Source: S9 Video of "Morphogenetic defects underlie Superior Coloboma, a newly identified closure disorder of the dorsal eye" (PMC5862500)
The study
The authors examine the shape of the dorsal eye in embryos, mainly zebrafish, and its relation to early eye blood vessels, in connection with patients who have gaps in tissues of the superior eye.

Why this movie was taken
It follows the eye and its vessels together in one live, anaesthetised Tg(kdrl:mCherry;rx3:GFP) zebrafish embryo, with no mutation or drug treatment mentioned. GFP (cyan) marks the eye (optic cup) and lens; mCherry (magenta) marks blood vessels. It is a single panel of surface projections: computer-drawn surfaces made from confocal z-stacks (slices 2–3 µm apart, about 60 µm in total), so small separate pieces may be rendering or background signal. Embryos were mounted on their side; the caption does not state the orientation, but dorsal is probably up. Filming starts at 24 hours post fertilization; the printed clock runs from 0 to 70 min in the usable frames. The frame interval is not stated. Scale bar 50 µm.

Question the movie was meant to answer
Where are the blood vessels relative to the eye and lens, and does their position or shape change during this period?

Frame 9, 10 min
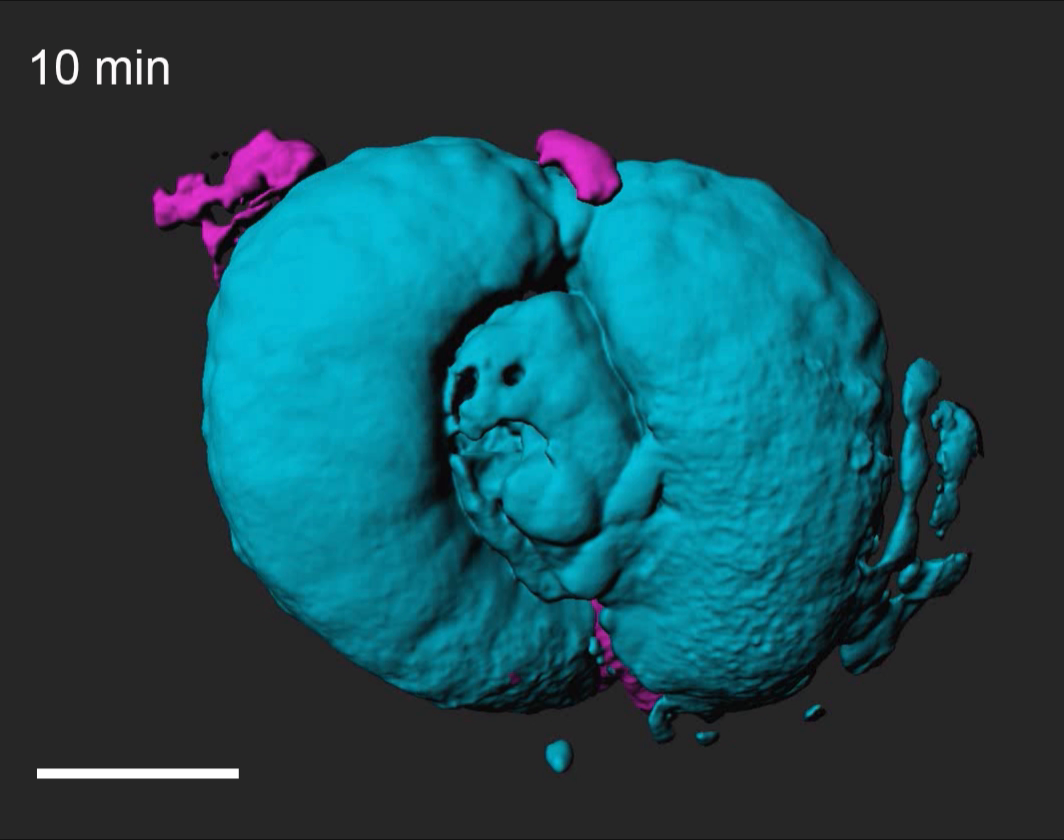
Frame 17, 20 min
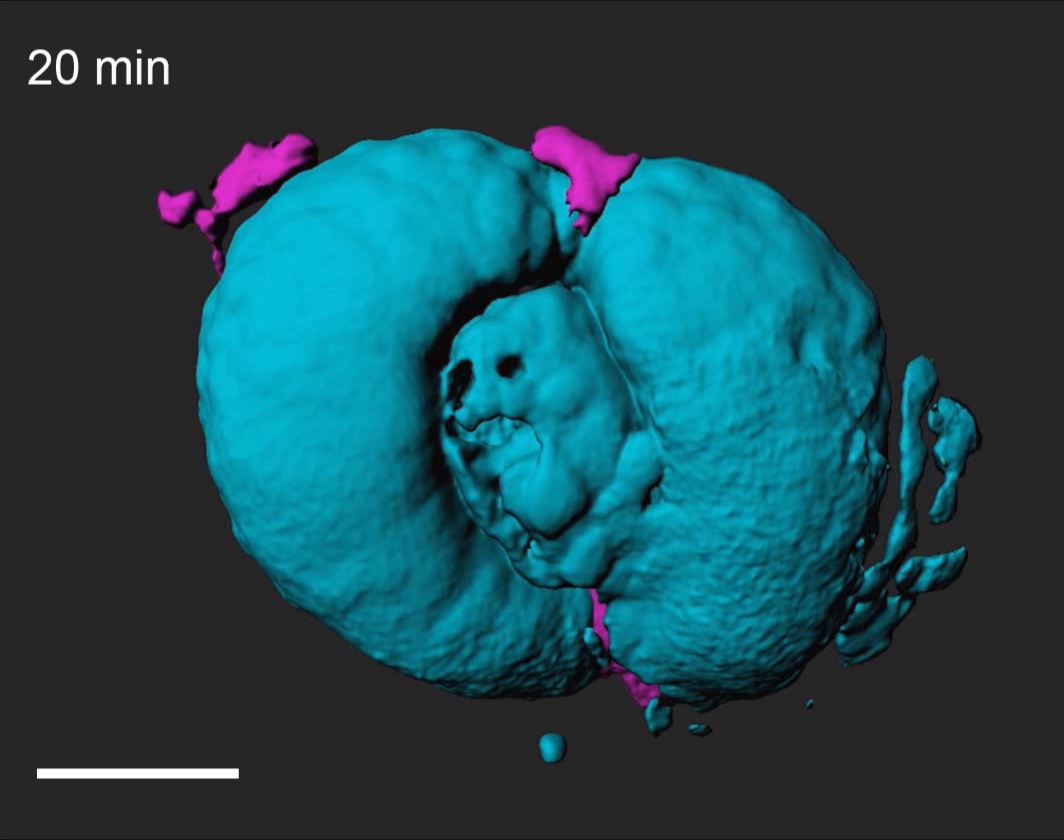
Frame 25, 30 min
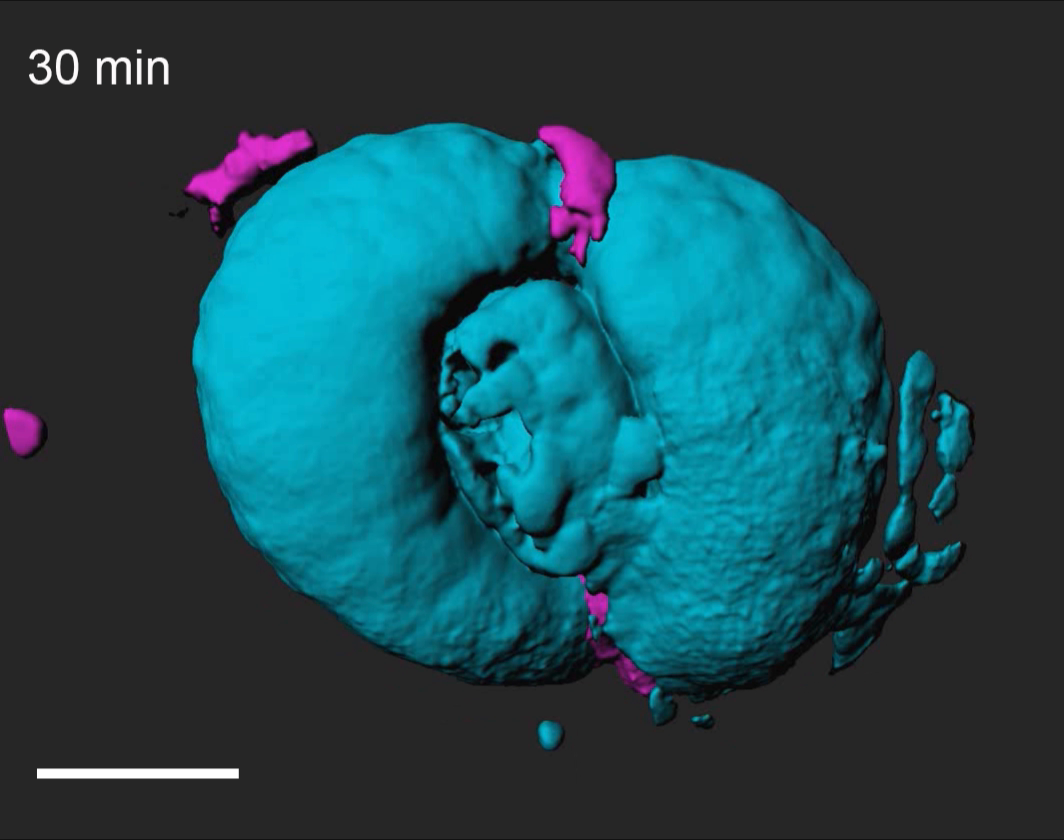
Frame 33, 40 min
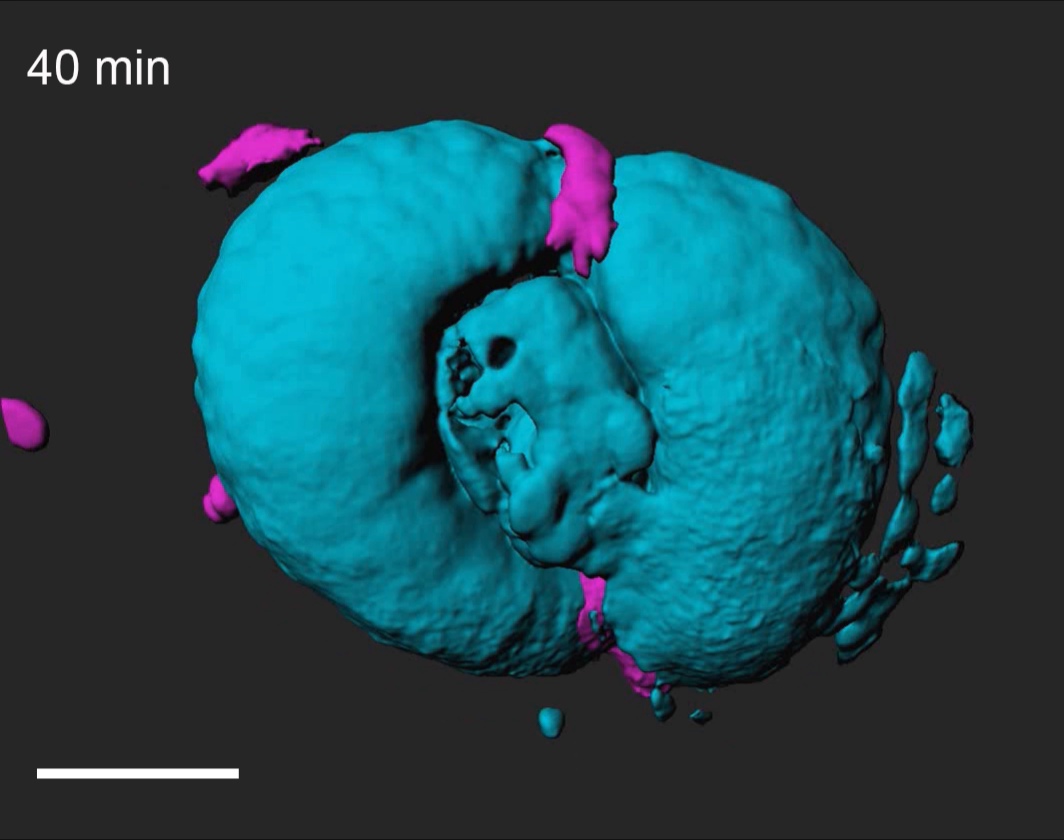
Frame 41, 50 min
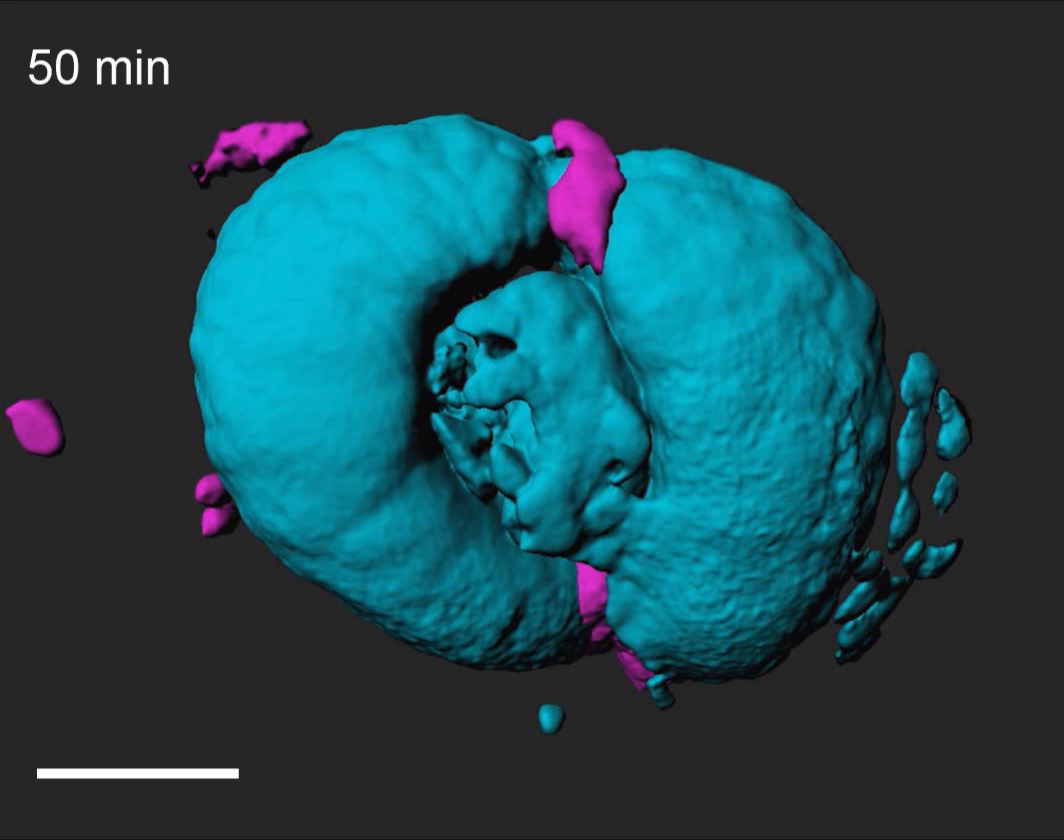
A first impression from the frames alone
Dorsal vessel waits, advances quickly, then nearly stalls at the lens margin while its outer end stays in place. Seen: the blunt segment is unchanged at 0 and 10 min. It extends inward about 20 µm by 40 min, gains little by 60 min, and is slightly shorter and broader at 70 min. The outer end stays at the dorsal rim, so the vessel lengthens rather than sliding in whole. Known: in other embryos this vessel reaches the lens edge and then extends nasally. Inference: the lens margin may be a stop or turning cue, with cells probing and spreading there before choosing the next path. A deeper course hidden by the projection would look the same.

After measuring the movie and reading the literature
Eye vessel slows on reaching the lens edge
In the one live zebrafish embryo filmed, the first surface blood vessel of the eye grows down the dorsal groove, slows sharply when its visible tip draws level with the lens edge, and broadens; whether the lens causes this is untested.

What cannot be tested comes first: these rendered surfaces give no depth, only one embryo was filmed with labelled vessels, and no lens was removed. The idea that the lens margin is a stop or turning cue is therefore untested.

What is seen, in 1 of 1 filmed embryos, is a change of pace. The dorsal radial vessel, first of the eye's surface vessels, enters the dorsal groove and lengthens from 19 µm at 10 min to 38 µm at 40 min. It then measures 38.9, 40.4 and 38.0 µm. Path length inside the vessel shows the same: 22 to 40 µm, then 41.6, 43.2 and 40.9 µm. Meanwhile it keeps spreading, from 418 to 484 µm². Only eight distinct images exist, so the early 'wait' is one interval, and the slowing is gradual.

The plateau begins when the tip is level with the upper end of the lens seam, by a hand-read landmark. A second, poorer landmark disagrees in part: measured to a hole in the lens surface, the tip still gains nearly 5 µm from 40 to 60 min and then gives back 2.5 µm. Eye roll makes the final shortening unproven. The tip also shifts sideways, but by 3 to 8 µm depending on the landmark, and the end of the vessel partly swings back by 70 min. A turn has not been shown here.

The likeliest biology is still ordinary. Earlier live imaging describes this vessel reaching the edge of the lens and then extending forward, or running forward above the lens. In the source paper, 3 of 3 other control eyes at 26 hpf have a foot or bend at the lens edge, though these are selected stills. At 34 hpf the vessel joins a cross vessel above the lens. Slowing of radial growth is what that route would give. In gdf6a mutants the vessel instead enters the space behind the lens edge, so stopping is not automatic at the lens. Growth in depth, or a thin tip below the surface threshold, remain possible; growing vessel area argues against general loss of red signal.

The paper shows this movie, appears to print its 30-min frame in Fig 7C, and its model draws the vessel at the rim at 24 hpf and at the lens at 26 hpf. The time course is not in the passages or figures I saw. What remains new is small: one embryo's slowing and broadening at about lens level.

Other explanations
1. The tip keeps advancing in depth or slowly across a rolling eye, so the stall is partly projection (about 0.2). For: single view, eye roll, lens-hole distance still falling to 60 min. Against: path length inside the vessel also flattens; ectopic deep connections were found in 0 of 12 and 0 of 10 controls at 34 and 54 hpf (Fig 8E), though those are later stages.
2. The surface threshold hides a thin leading tip (about 0.15). For: the rendered eye shrinks from 304k to 268k px and the upper-left vessel from 4,936 to 1,519 px. Against: DRV area rises and new magenta pieces appear, so red signal is not lost everywhere. Thin protrusions could still be missed.
3. A distinct pause with probing at a lens cue (about 0.2, overlapping the leading account). Protrusion and retraction before directed migration is known in zebrafish brain capillaries. No test here.
4. Whole-vessel sliding: not supported, since length doubles with the outer end at the rim. But the parent vessel is mostly not rendered here, so that outer end may be the edge of the imaged or thresholded volume; its constancy is weak evidence.

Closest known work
Nearest: PMC5405983 (Hashiura 2017, opened, passages only). The dorsal ciliary vein (same vessel) 'reached the edges of the lens' and 'then extended rostrally'; stacks every 18-35 min. Same two-step route; no slowing mentioned in passages read.
PMC4406013 (Kaufman 2015, opened, passages only): DRV sprouts at 22-23 hpf grow ventral-anterior, then anteriorly dorsal to the lens, joining the CrDI at about 31-33 hpf. Same vessel and route; no tip speed in passages read.
PMC5862500 (source, opened): growth through the sulcus to the lens; mutant vessel goes deep.
PMC12702683 (opened, passages only): two-phase tip-cell behaviour in brain capillaries, a different vessel.
Left as new: only the 10-min-interval time course, i.e. slowing with broadening at about lens level, in one embryo.

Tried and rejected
Patch registration gave near-zero shifts on the two retinal lobes while outlines showed roll, so it was not used. The vessel tip in S3 DIC cannot be traced. Whether the vessel top is cut by the volume edge is unresolved. An automatic seam finder was tried to replace the hand-read seam and failed at several time points (values jump), so the seam gap stays hand-read. Path length supported the plateau; the lens-hole landmark weakened its exact coincidence with the lens, and the 10-µm end average weakened the turn. Retraction at 70 min rejected as unproven. In 7 searches no lens-removal test of this vessel surfaced.

